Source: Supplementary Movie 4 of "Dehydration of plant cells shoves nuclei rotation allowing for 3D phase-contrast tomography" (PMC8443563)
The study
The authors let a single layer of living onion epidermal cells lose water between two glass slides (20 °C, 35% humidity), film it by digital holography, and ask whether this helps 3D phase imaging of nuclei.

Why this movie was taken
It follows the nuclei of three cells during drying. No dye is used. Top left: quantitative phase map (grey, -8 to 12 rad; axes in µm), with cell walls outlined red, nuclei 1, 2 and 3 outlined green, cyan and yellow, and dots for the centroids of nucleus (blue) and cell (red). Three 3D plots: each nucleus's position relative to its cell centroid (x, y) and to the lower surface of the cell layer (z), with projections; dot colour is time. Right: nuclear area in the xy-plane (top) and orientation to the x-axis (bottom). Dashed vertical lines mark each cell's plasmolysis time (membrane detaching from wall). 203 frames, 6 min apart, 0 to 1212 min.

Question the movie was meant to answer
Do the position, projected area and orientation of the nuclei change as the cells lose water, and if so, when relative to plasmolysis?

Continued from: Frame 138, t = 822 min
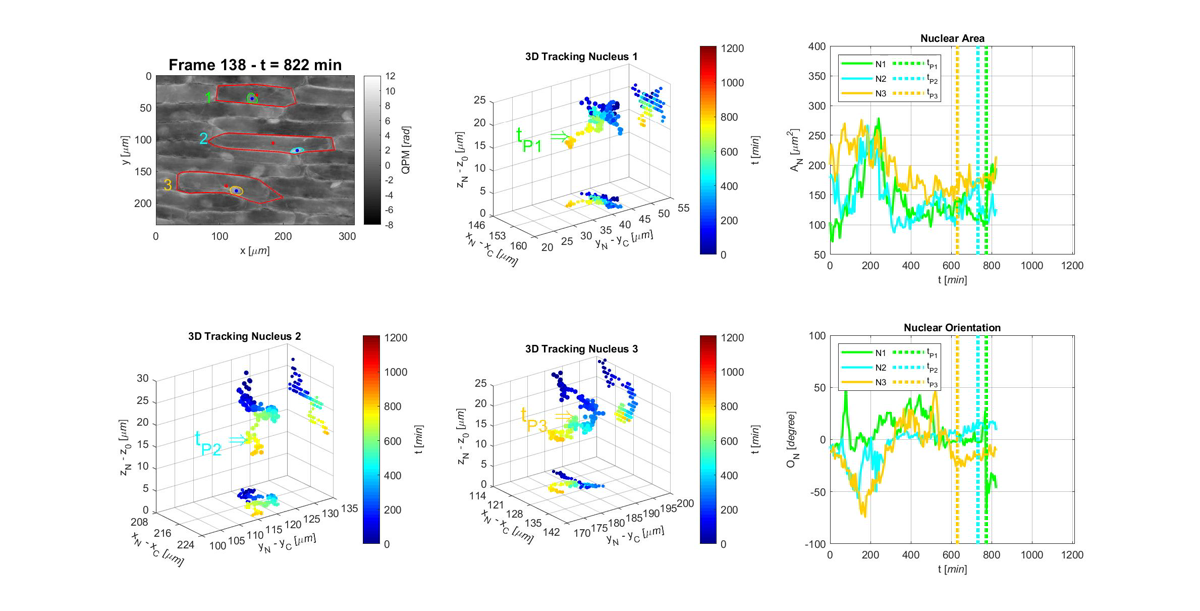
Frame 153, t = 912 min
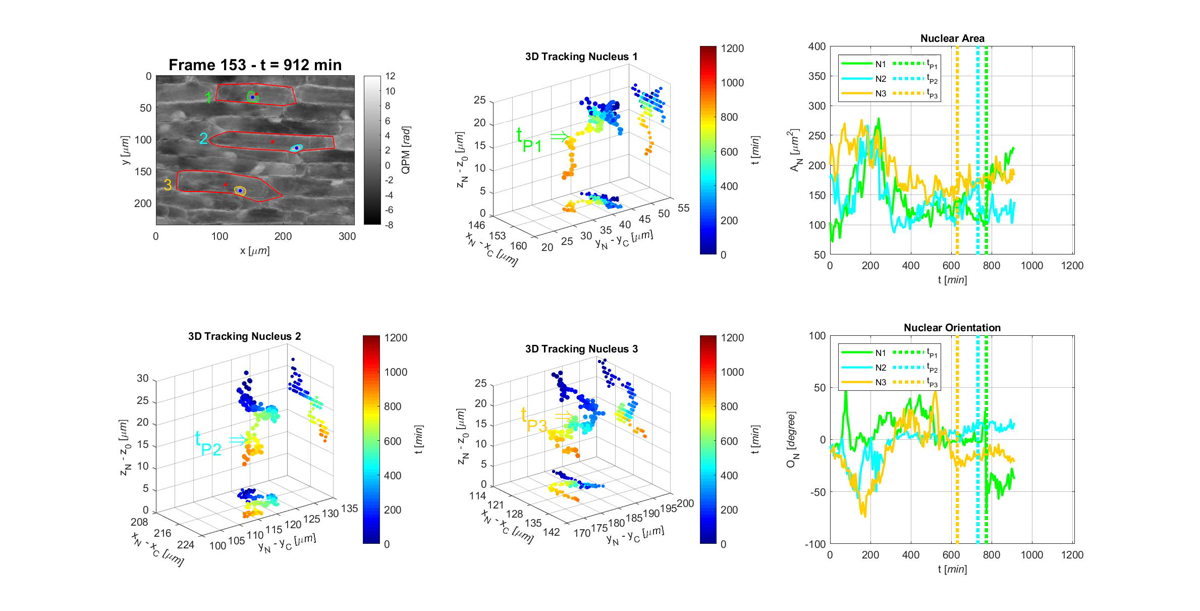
Nucleus 1 now sinks fast, while its neighbours settle more slowly. It drops by roughly 6–7 µm, from about 13.5 to 7 µm above the layer's base, mostly between 830 and 900 min and with little sideways travel. Nuclei 2 and 3 go down only about 2 µm. Rounded protoplast edges are now visible inside the end walls of the tracked cells, most clearly in cells 2 and 3, so plasmolysis is well under way. As detached protoplasts shrink and the vacuole's support fails, nuclei probably settle with the retreating cytoplasm. Collapse of the drying layer would lower all three too, but the unequal drops suggest that attachment within each cell also matters.

Nucleus 1 now lies close to its cell's centroid, although its lower edge is still near the side wall, and its projected area climbs to about 225 µm². A nucleus flattening face-on as the cell thins would enlarge this way without taking up water. Its orientation wavers between about −60 and −30°, so its roundness still limits that reading. Nucleus 3 slides a further 6 µm along its cell toward the tapered tip at a steady modest tilt, with its area near 170–190 µm². Nucleus 2 remains a small lens beside its wall. Release and rounding therefore do not automatically follow plasmolysis.

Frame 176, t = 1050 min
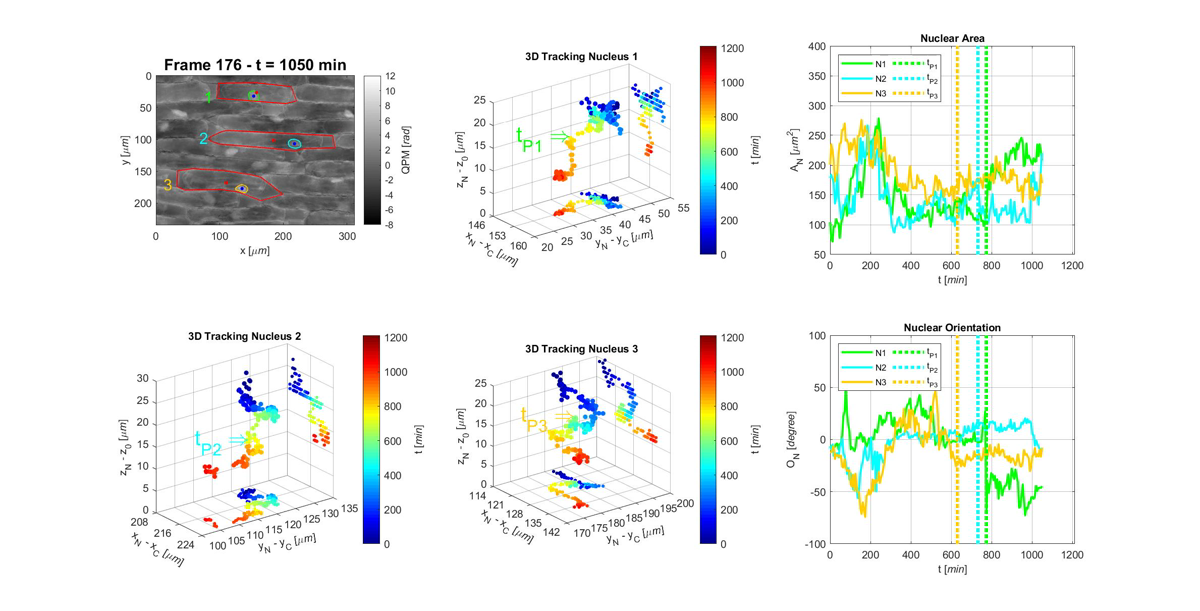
Nucleus 2 finally leaves its side wall, about four and a half hours after its cell's plasmolysis time. Between two frames, at about 984–990 min, it jumps 4–5 µm toward the cell's midline, with only a 1–2 µm loss of height. Its lens opens into a fuller oval, projected area rises from about 120 to 150–190 µm² and more by the end, and orientation swings from about +15° to roughly −10°. Its phase contrast roughly halves, as expected if it turns from edge-on to face-on, and phase begins to fall around it in the cell.

An untracked nucleus in a cell between cells 2 and 3 also turns from a thin lens into a broad oval at about 970–990 min. A wall contact or cytoskeletal anchor giving way could still free nucleus 2, but the near-coincidence suggests that a mechanical change shared by neighbouring cells triggers both. Plasmolysis appears to permit release without setting its timing.

Nucleus 1's fast descent has ended roughly 8–9 µm above the layer's base, where it makes only small shifts. Its area fluctuates around 200–245 µm², so enlargement has levelled off too. Nucleus 3 stays near its wall, drifting slightly further along the cell, and its area slips to about 140–185 µm². The opposite trends in area still argue against uniform nuclear dehydration.

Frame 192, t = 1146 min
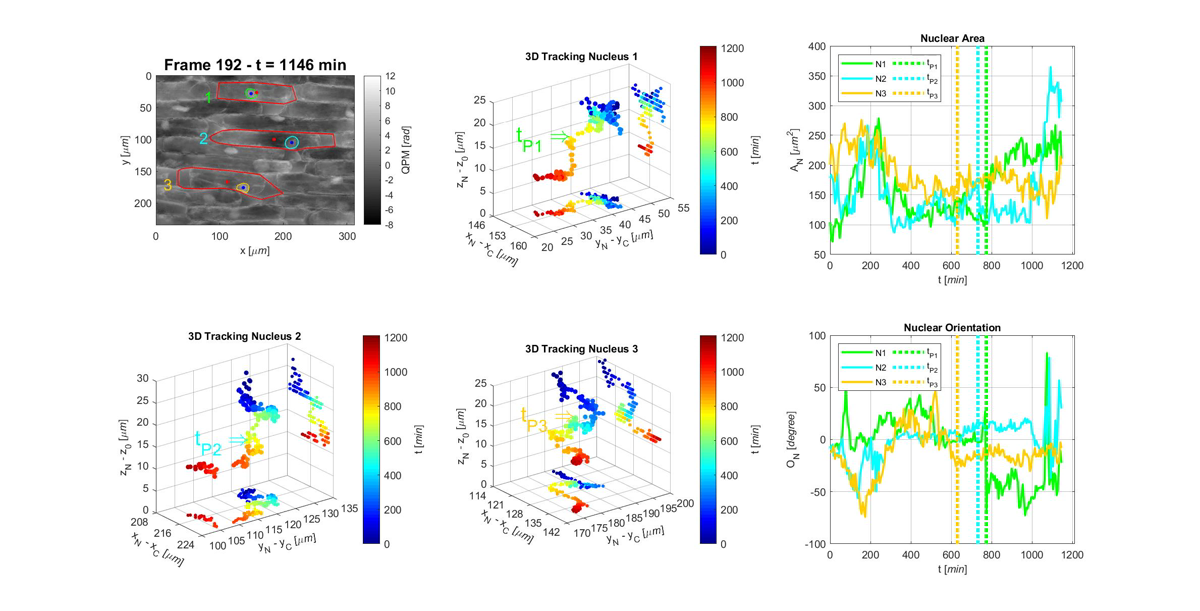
Nucleus 2, now off its wall, spreads abruptly into a broad, nearly circular outline. Its projected area reaches about 315 µm² by 1080 min and peaks near 365, the largest value of any nucleus here, before fluctuating between about 280 and 340. It shifts about 5 µm along its cell toward the middle, at a nearly constant height of 11–12 µm. Its phase contrast stays low, about 2.5 rad against 5–6 while it was a lens. A drop at its very centre shows that the change is more than an outline drawn too generously. Flattening face-on in a thinning cell would produce this without water uptake, but swelling after membrane damage would dilute it too. The neighbouring nucleus between cells 2 and 3 also grows broad and faint. Phase keeps falling around nucleus 2, consistent with local thinning or fluid loss, though a background change could contribute.

Nucleus 1's area fluctuates between about 190 and 265 µm² with only a weak upward drift, while it creeps about 2 µm inward at steady height. The orientations of nuclei 1 and 2 jump by up to 100° or more, but in such round outlines this need not be true turning. Nucleus 3 keeps its height near 12 µm, and its area dips to about 110 µm², then recovers towards 190 or more, so that loss was not lasting shrinkage.

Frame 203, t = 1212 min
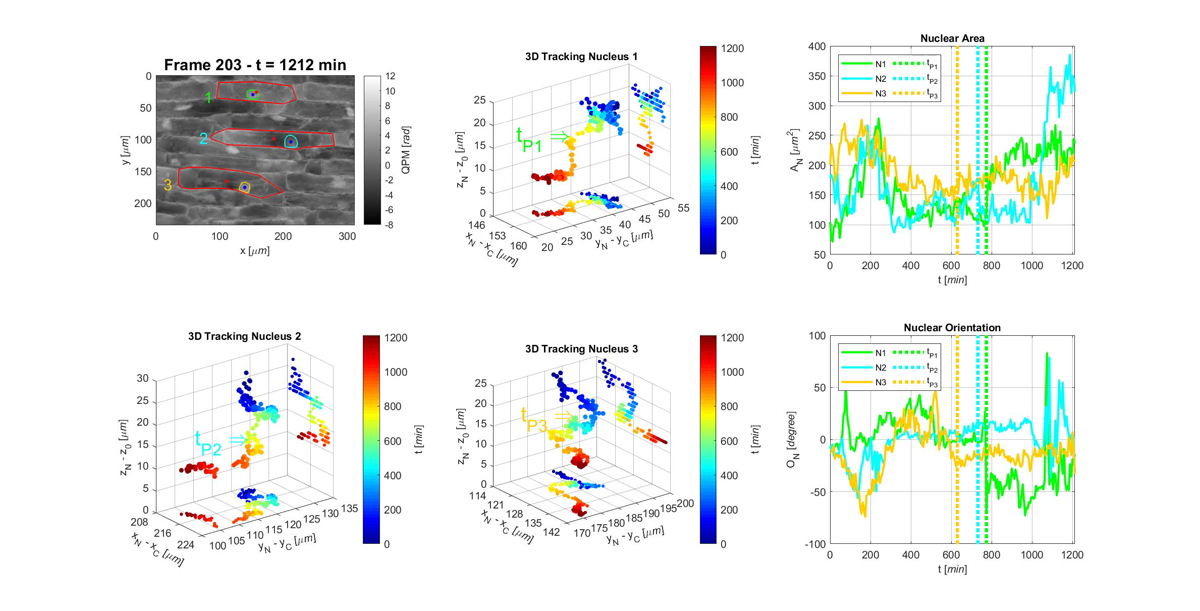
The nuclei have largely stopped travelling, perhaps because the shrunken protoplasts leave little depth to sink through. They end at different heights, about 7 µm above the layer's base for nucleus 1, 10 for nucleus 2 and 12 for nucleus 3, all well below their starting 20–25. Loss of actin transport need not be assumed: in other plasmolysed plant cells, actin still radiates from the nucleus and organelles keep moving (PMC4844282). Nucleus 2 stays broad and rounded, its area reaching about 385 µm² near 1190 min before easing to roughly 325–340, so its spreading has persisted for over two hours. The low phase around it also persists, which still fits local thinning or fluid loss. Nucleus 1 stays near 185–245 µm², and nucleus 3 fluctuates near 200. Protoplast edges now stand roughly 20–25 µm inside the end walls of cells 2 and 3, while the long sides remain near the wall.

Across the movie, position, area and orientation all changed well before plasmolysis, often reversibly. The lasting release and enlargement of nuclei 1 and 2 came at or after it, with cell-specific delays, while nucleus 3 travelled along its cell. Weakening vacuole support explains this sequence best, but without volume or turgor measurements, flattening cannot be separated from swelling.

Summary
In a turgid onion epidermal cell, the vacuole squeezes the nucleus against the wall while the cytoskeleton holds or moves it. Drying should weaken that squeeze.

From 0 to about 300 min, with cells still filling their walls, all three nuclei shifted, tilted and changed projected area, often reversibly. Nuclei 2 and 3 turned to about −55° and −75°, then swung back; areas peaked near 265–280 µm². Phase contrast generally fell as area rose, as expected of flattened nuclei rolling between edge-on and face-on. From about 350 to 630 min areas stayed lower and movement slowed.

Marked plasmolysis came at about 630 (cell 3), 730 (cell 2) and 775 min (cell 1). The protoplasts then visibly drew back from the end walls, while their long sides stayed near the wall. Nucleus 1 left its wall around its cell's time, then sank and enlarged. Nucleus 2 rounded and dropped before its time, became a lens again, left its wall near 990 min, and spread to 385 µm². Nucleus 3 stayed beside its wall but slid about 16 µm along its cell toward the tapered tip. They ended about 7, 10 and 12 µm above the layer's base, from 20–25. Lost vacuole support and a thinning layer probably both contributed.

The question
Yes, all three properties change, beginning well before plasmolysis (204 min). Only nucleus 1 shows a sharp change at its marked time: a jump to about −70° and rounding (822 min), with its fast descent 60–120 min later (912 min). Nucleus 3 passes its time without a jump (636 min). Nucleus 2 drops about 5 µm shortly before its time (732 min), and its largest changes come hours afterwards (1050–1212 min). There is no shared area response.

The plotted sideways coordinates match image coordinates, and the cells themselves shift by 10–16 µm, so sideways movement must be judged against each cell's outline. On that basis nuclei 1 and 2 end somewhat nearer their centroids and nucleus 3 much further away. Membrane retreat is visible; the authors' companion movie of the same cells traces protoplasts shrinking to about 80, 85 and 75% of cell area. Three cells and no hydrated control leave causation open.

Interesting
1. Nuclei 2 and 3, in separate cells, made similar negative turns at about 100–200 min. The companion tomography movie follows a nucleus in a cell between them that rolls through almost a full turn from 90 to 240 min. Cell outlines hardly moved then, so sideways imaging drift does not explain it; a tissue-wide mechanical or cytoskeletal response to early water loss could. Moderate confidence in the coincidence, low in the cause. Test with hydrated controls and latrunculin to block actin.

2. Nucleus 2 stayed at its wall for about 260 min after its cell's plasmolysis time, then moved off within one frame. Membrane–wall links such as Hechtian strands, known from plasmolysed onion epidermis (PMC4844282), or remaining side-wall contact could hold it. An untracked nucleus in a nearby cell opened from lens to oval within about 20 min of this, so a shared mechanical trigger is also possible. The delay is fairly certain, the cause is not. Test with labelled actin and plasma membrane, laser-cutting the links, and timing many nuclei.

3. Nucleus 2's area then more than doubled from about 150 µm² while its phase contrast fell from 5–6 to about 2.5 rad. That makes a merely generous outline unlikely, and fits face-on flattening or dilution by swelling equally. The enlargement is fairly certain, its meaning is not. Test with 3D volume from a nuclear marker, a viability dye, and rehydration.

